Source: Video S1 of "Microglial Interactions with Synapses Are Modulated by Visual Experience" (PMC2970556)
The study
The authors use electron microscopy and two-photon imaging in living, anaesthetised juvenile mice to examine how microglia, the brain's immune cells, relate to synaptic structures in primary visual cortex, under normal and altered visual experience.

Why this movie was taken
It is part of the basic description under normal visual experience (12-h light/dark cycle, no light deprivation). The mouse is CX3CR1-GFP/Thy1-YFP (P28–P39), imaged through thinned skull in layers I/II. Microglia (GFP) are shown in yellow; YFP-labelled layer V neurons, including their dendrites and spines, in green. Yellow comes from displaying the GFP channel as red and the GFP+YFP channel as green. Single panel, one depth about 50 µm below the pial surface, one frame every 5 min, clock printed from 0 to 55 min (12 frames). No scale bar in the frames. Overlap of colours can only suggest contact, as resolution is about 0.35 µm laterally and 1.3 µm in depth.

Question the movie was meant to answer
How do microglial processes and nearby dendritic spines behave relative to each other over about an hour?

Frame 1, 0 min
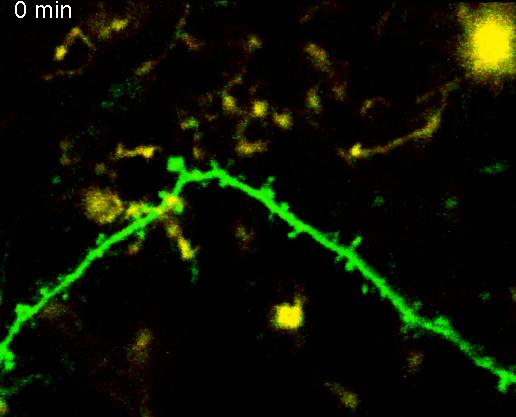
A microglial arbor and a stretch of layer V pyramidal dendrite share the same patch of superficial visual cortex. The YFP-filled dendrite carries spines, each normally the postsynaptic side of an excitatory synapse. The microglia express GFP from the Cx3cr1 locus; in other in vivo studies of intact cortex their somata stay put while actin-driven processes extend and retract over minutes, sampling the surrounding tissue. Spines in juvenile cortex are also known to change shape, appear and disappear, so the experiment asks whether these two kinds of movement are related when vision is normal.

At the start, a brightly GFP-filled body, probably a microglial soma, lies away from the dendrite, and a thin, curved process runs from near it and ends in a swollen tip. Other microglial pieces look disconnected, most likely because branches pass in and out of this one optical plane. Just below the dendrite's bend, GFP-positive processes cross or overlie the shaft and neighbouring spines, while a large-headed spine at the bend has microglial processes nearby but no clear overlap. The overlap makes contact possible, but the depth resolution cannot prove it. The dendrite is continuous and spiny, without the beading expected of injury, and a single frame cannot yet show motility.

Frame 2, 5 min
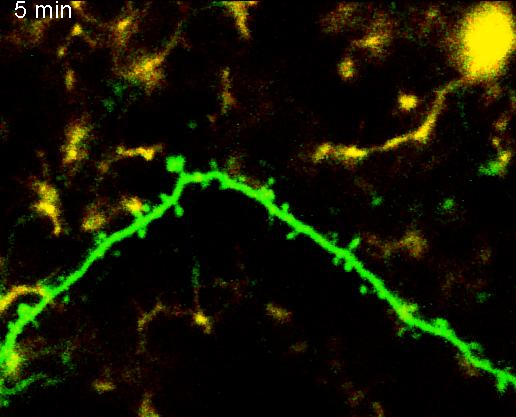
The microglial pattern is replaced almost everywhere in this step, which is too much to read as five minutes of remodelling. The soma's bright outline becomes about 1.7 times larger, fragments far from the dendrite are exchanged, and the balance between the GFP and YFP displays also changes. A shift in depth, a change of acquisition or a break in the sequence explains this better than motility. The overlap below the bend is gone and the spine it partly covered stands clear with its head intact. That spine is present, but the disappearance of the overlap cannot be timed or called a withdrawal.

The layer V dendrite keeps its course and most of its spines, as a thick, slowly changing structure would. The large-headed spine and the short microglial segment beside it are also recognisable, so this is still the same field.

This image is therefore the safer starting point for following contacts. One microglial tip abuts small spines below the bend, a curved process meets the shaft near its far lower end, and fainter signal lies on a spine base past the bend. The process from the soma reaches farther toward the dendrite here, but whether it grew or came into the plane is open.

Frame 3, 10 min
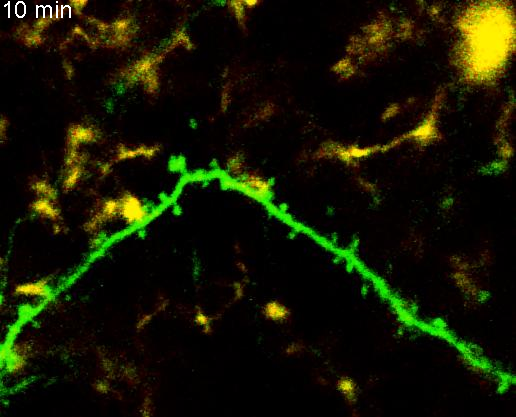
A microglial process is concentrating at one spiny stretch of the dendrite. The tip that abutted spines at 5 min is now a large, GFP-rich bulb against the shaft, joined by a bridge to a neighbouring piece that earlier looked separate. Cytoplasm probably flowed into the tip as actin reorganised, although part of the process rising into this plane would look similar. The small spine beside it is now partly covered and its outline blurred, so its fate cannot be read yet.

Other contacts change independently. Past the bend, the faint microglial signal on the shaft and a spine base has spread to cover several times more area. The curved process near the lower end has lost its outer arc from the plane but keeps its tip at the shaft, so this apposition is seen in two frames five minutes apart. The soma-linked process is fainter at its tip and near the soma, from either retraction or a small change in depth. The large-headed spine remains stable.

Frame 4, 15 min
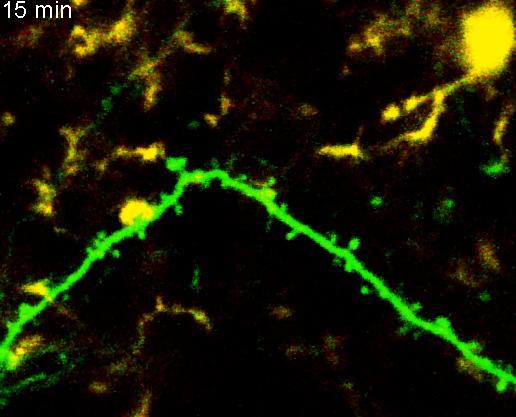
The microglial process at the spiny stretch has gathered into one compact, GFP-rich bulb that cups the edge of the shaft, while its bridge and neighbouring piece have gone from the plane. Cytoplasm from those branches probably drained into the bulb, though they could have tilted out of focus. The bulb now covers the small spine's position, so that spine may be engulfed, shrunken or simply masked; only the bulb's withdrawal will tell.

At the bend, the microglial segment has brightened and extended, closing most of its gap to the large-headed spine. The head looks slightly flatter and broader, but only by an amount near the limit of measurement, so the spine shows no clear response to the approach. Past the bend, microglial signal on the shaft and spine base is somewhat weaker but still present, so this overlap now spans several frames.

The soma now shows two branches in continuity with it, and both it and the dendrite look brighter. A slight depth shift probably contributes, so the brightening need not mean growth.

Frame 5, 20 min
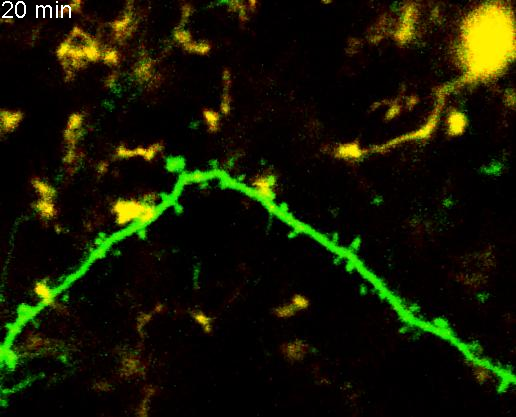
The microglia keep redistributing their cytoplasm while the dendrite stays put. At the spiny stretch, the compact bulb has flattened and spread along the shaft, so it is a motile ending rather than a parked one. It still hides the small spine, whose fate stays open.

At the bend, the microglial segment has thinned and pulled back partway from the large-headed spine, whose head has not measurably changed. A spine farther along looks slightly longer with no microglial signal beside it, so small fluctuations in outline need no visible contact. Past the bend, microglial signal on the shaft and spine base has strengthened again, so this overlap has been present in every frame since 5 min. Separate brief visits between frames could look the same.

The soma's lower branch is now continuous with its swollen tip, which has shortened, probably by local retraction. Its upper branch has broken into faint fragments, and a round bulb has appeared nearby, either newly swollen or entering this plane.

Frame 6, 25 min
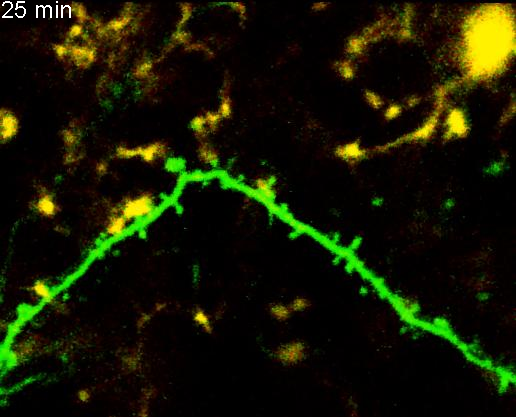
The microglial ending at the spiny stretch is splitting and exploring along the dendrite. Its single mass is now two lobes, the smaller one farther from the bend and still close to the shaft, so cytoplasm has probably flowed into a new protrusion while the original body narrowed. A small YFP-positive bump shows in the notch between the lobes. It may be the hidden spine's base, which would weaken the engulfment idea, but it is too indistinct to settle the matter.

Another process now approaches the dendrite from above. Microglial signal covers an isolated YFP-positive punctum that was bare at 20 min, and a fainter extension reaches a spine just past the bend; this is probably outgrowth, though a branch rising into the plane could look alike. Near the soma, fragments now form an arc, again either regrowth or re-entry.

The large-headed spine keeps its shape, and the small apposition near the lower end persists. Contact durations therefore differ between endings.

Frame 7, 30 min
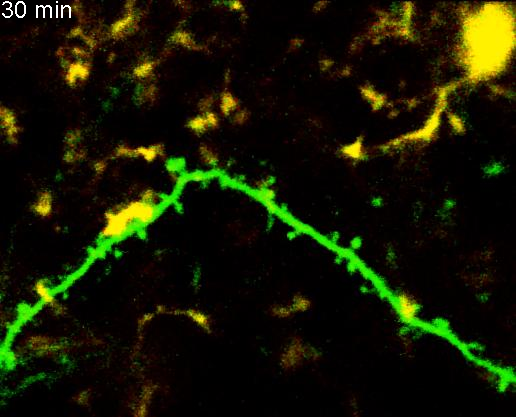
The microglial ending at the spiny stretch has consolidated its hold on the dendrite. The two lobes have fused into one larger, GFP-rich mass that arches along the shaft, so the split was a brief reshaping; cytoplasm has probably filled the gap as the smaller lobe enlarged. The YFP-positive bump persists under the arch and looks broader, which favours a spine being cupped from above over one that has been engulfed, though its head remains unresolved.

Contacts elsewhere are being exchanged. Past the bend, the overlap on the shaft and spine base has faded and that spine is still there. Much farther along the same arm, strong microglial signal now covers a protrusion that had only a faint trace at 25 min, from either a tip arriving or a process rising into the plane. Near the lower end, the long-lived apposition now reaches across the shaft.

Near the soma, the round bulb has shrunk and the arc has broken up again, so that regrowth, if real, did not last. The large-headed spine remains stable.

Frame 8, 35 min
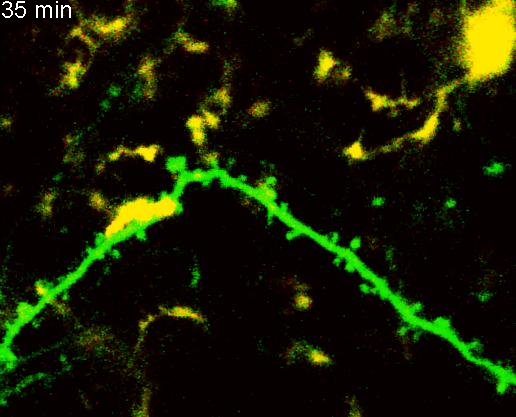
The microglial ending at the spiny stretch is advancing along the dendrite toward the bend. Its GFP-rich mass has sent a blunt lobe over the shaft to a spine on the opposite side that stood clear at 30 min, and only that spine's outer edge still shows. Because the older part stays thick, this looks like outgrowth fed by cytoplasm, probably actin-driven, more than the whole ending sliding. The lobe may wrap the shaft or merely pass above or below it. The bump seen under the arch can no longer be resolved, so the hidden spine's fate remains open.

On the far arm, the strong overlap has gone and a YFP-filled protrusion remains there, so this encounter was brief and did not visibly remove the spine. The apposition near the lower end has weakened across the shaft. Above the bend, microglial pieces have extended toward the dendrite, with faint signal at a spine, while the large-headed spine stays stable.

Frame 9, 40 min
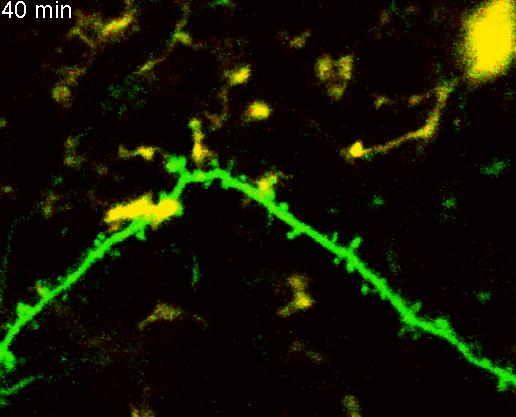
The microglial ending at the spiny stretch is letting go at its rear while it holds its front. Its far end has lifted off the shaft, leaving a dark gap above bare dendrite, while the lobe nearer the bend has rounded up and now spans the shaft. Cytoplasm has probably shifted forward as rear adhesion was lost, although tilting in depth could contribute. The uncovered shaft is intact and the opposite spine's outer edge persists, but no clear spine emerges in the gap. The small hidden spine may still lie under the remaining mass, so its fate stays open.

Above the bend, a microglial piece has stretched into a thin process almost reaching the shaft. The YFP punctum it covered at 25 min seems to be re-emerging at its far end, and the neighbouring spine has lost its faint overlap. Just past the bend, microglial signal covers a spine more strongly, while the apposition near the lower end has shrunk. The large-headed spine remains stable.

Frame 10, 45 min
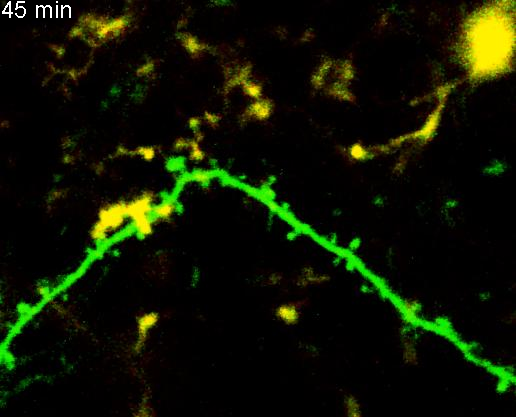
The microglial ending at the spiny stretch has reversed its shift: its front lobe has collapsed to a small remnant on the shaft, while its rear has extended away from the bend and nearly touches the dendrite again. The forward move at 40 min was therefore a transient protrusion rather than the start of steady travel. Cytoplasm has probably drained back as actin support moved elsewhere, including into a new finger crossing the shaft to a lower spine that was bare at 40 min. The opposite spine under the retracted lobe is exposed again and present, which argues against its removal. The small hidden spine remains unresolved.

Past the bend, the stronger overlap has disappeared and its spine stands clear with a distinct protrusion, so this encounter also left the spine in place. The thin process above the bend has shortened or broken out of the plane without a clear bridge to the shaft. The large-headed spine is stable. Contacts are being exchanged faster than the dendrite visibly changes.

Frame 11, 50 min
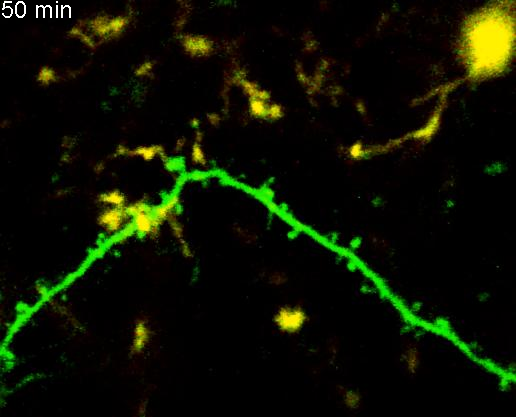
The microglial ending at the spiny stretch is breaking up its broad cover while keeping a smaller hold on the dendrite. Its rear mass has thinned into two lobes set back from the shaft, while the finger that crossed to the lower spine is now a compact bulb, with that spine's tip still showing beyond it. Weaker signal runs along the shaft toward the bend, and a new thin process extends past the dendrite into the neuropil. Cytoplasm has probably been redistributed into these protrusions, though tilting in depth could separate the lobes. A YFP-positive bump mixed with microglial signal emerges above the bulb, about where the small spine was hidden; this favours its survival without proving it.

At the bend, the microglial segment has sent a fine, faint extension to the edge of the large-headed spine. The gap had also narrowed at 15 and 25 min and reopened each time, so this segment approaches repeatedly, and the head has not visibly responded. On the far arm, faint overlap has cleared, leaving a spine.

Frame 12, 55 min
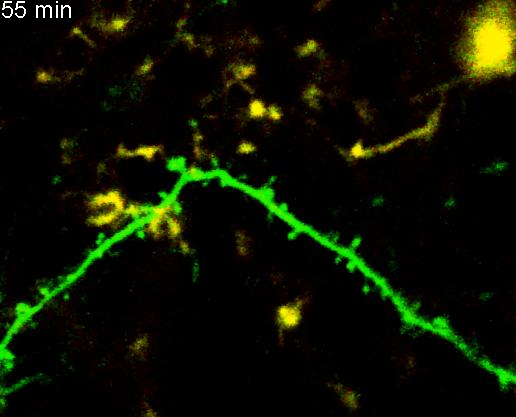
The microglial ending at the spiny stretch has turned its compact lobes into curved and forked protrusions. The two rear lobes now join as a horseshoe set back from the shaft, and a short fork straddles the space below the dendrite nearer the bend. Cytoplasm probably flowed along new actin-supported branches. The horseshoe resembles a cup, but no YFP shows inside, so nothing indicates that it holds a piece of this dendrite.

The bulb has left the lower spine, which stands clear. Beside the shaft, an elongated YFP-positive protrusion with microglial signal at its tip now emerges about where the small spine was hidden. That strengthens the case for survival, though its identity is not certain.

The fine extension has withdrawn from the large-headed spine, whose head is unchanged, and microglial signal now overlies the shaft just past the bend. The lower-end apposition has faded, leaving its spine. Over the 50 minutes since 5 min, contacts turned over repeatedly without clear loss of a followed spine; slower effects remain possible.

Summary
Microglia sample the neuropil with fine, probably actin-driven processes, while layer V dendrites hold excitatory postsynaptic sites on spines. From 5 to 55 min the soma stayed in place and the dendrite kept its course, but microglial endings changed between most frames. Below the bend, one ending gathered into a bulb on the shaft (10–15 min), spread and arched along it (20–30 min), advanced over a spine opposite (35–40 min), then withdrew and branched (45–55 min). A far-arm overlap was strong only at 30 min. Appositions near the lower end (5–35 min) and past the bend (5–40 min) were present in every frame of those spans, with varying strength.

The image labelled 0 min probably does not precede the one at 5 min. Its microglial pattern correlates with 55 min (0.82) as closely as successive frames do with each other (median 0.79), but hardly with 5 min (0.28); frames 50 min apart, at 5 and 55 min, reach only 0.32. Its tissue position and channel balance also match the end of the series. A return of focus alone would not restore motile endings after an hour, so this image most likely belongs after 55 min, although the frames cannot prove it. Video S6 of the same paper has a similar misfit in its first frame, while Videos S4 and S5 do not. The change from 0 to 5 min should therefore not be read as motility.

Channel balance also changes between 30 and 35 min, and the soma's bright outline halves from 35 to 55 min, so brightness is a poor guide across the series and some late thinning may come from depth drift.

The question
The movie answers this partly. Microglial processes repeatedly came close to the shaft and spines, stayed for one frame to about 35 minutes, and left, while the followed spines changed little. The spine opposite the ending was covered at 35–40 min and exposed at 45 min. The far-arm protrusion, covered at 30 min, was present at 35 min. The large-headed spine persisted with only small variation in outline, while a nearby microglial segment approached it at 15, 25 and 50 min. A YFP-positive protrusion at 50–55 min suggests that the small hidden spine survived. In hippocampal slices the mean contact lasts about 1.5 min [PMC5015055], so five-minute sampling may miss visits or merge separate ones. Overlaps do not prove contact, and one plane over less than an hour cannot show effects on synaptic function or later survival.

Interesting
The ending below the bend stayed at one short dendritic stretch from 10 to 55 min while changing shape throughout. A local signal such as ATP might hold it there, or the branch may simply occupy that territory. P2Y12 is an uncertain candidate, because its loss leaves basal process motility in visual cortex unchanged [PMC4786684]. Confidence in local persistence is moderate, in a signal low. Registered z-stacks with calcium and ATP imaging could test it.

The horseshoe at 55 min resembles a phagocytic cup without visible YFP. If the image labelled 0 min follows it, the horseshoe became a rounded, rimmed body and the process below the dendrite extended farther into the neuropil. It could enclose unlabelled axonal or extracellular material, or be an ordinary branch loop. Confidence in uptake is low. Correlative electron microscopy and lysosomal labelling could distinguish these.

The microglial segment near the large-headed spine kept much the same place while other endings turned over, suggesting stable branches with exploratory tips. Confidence in its persistence is moderate, in a distinct branch type low. Faster volumetric imaging with actin and microtubule reporters could test this.

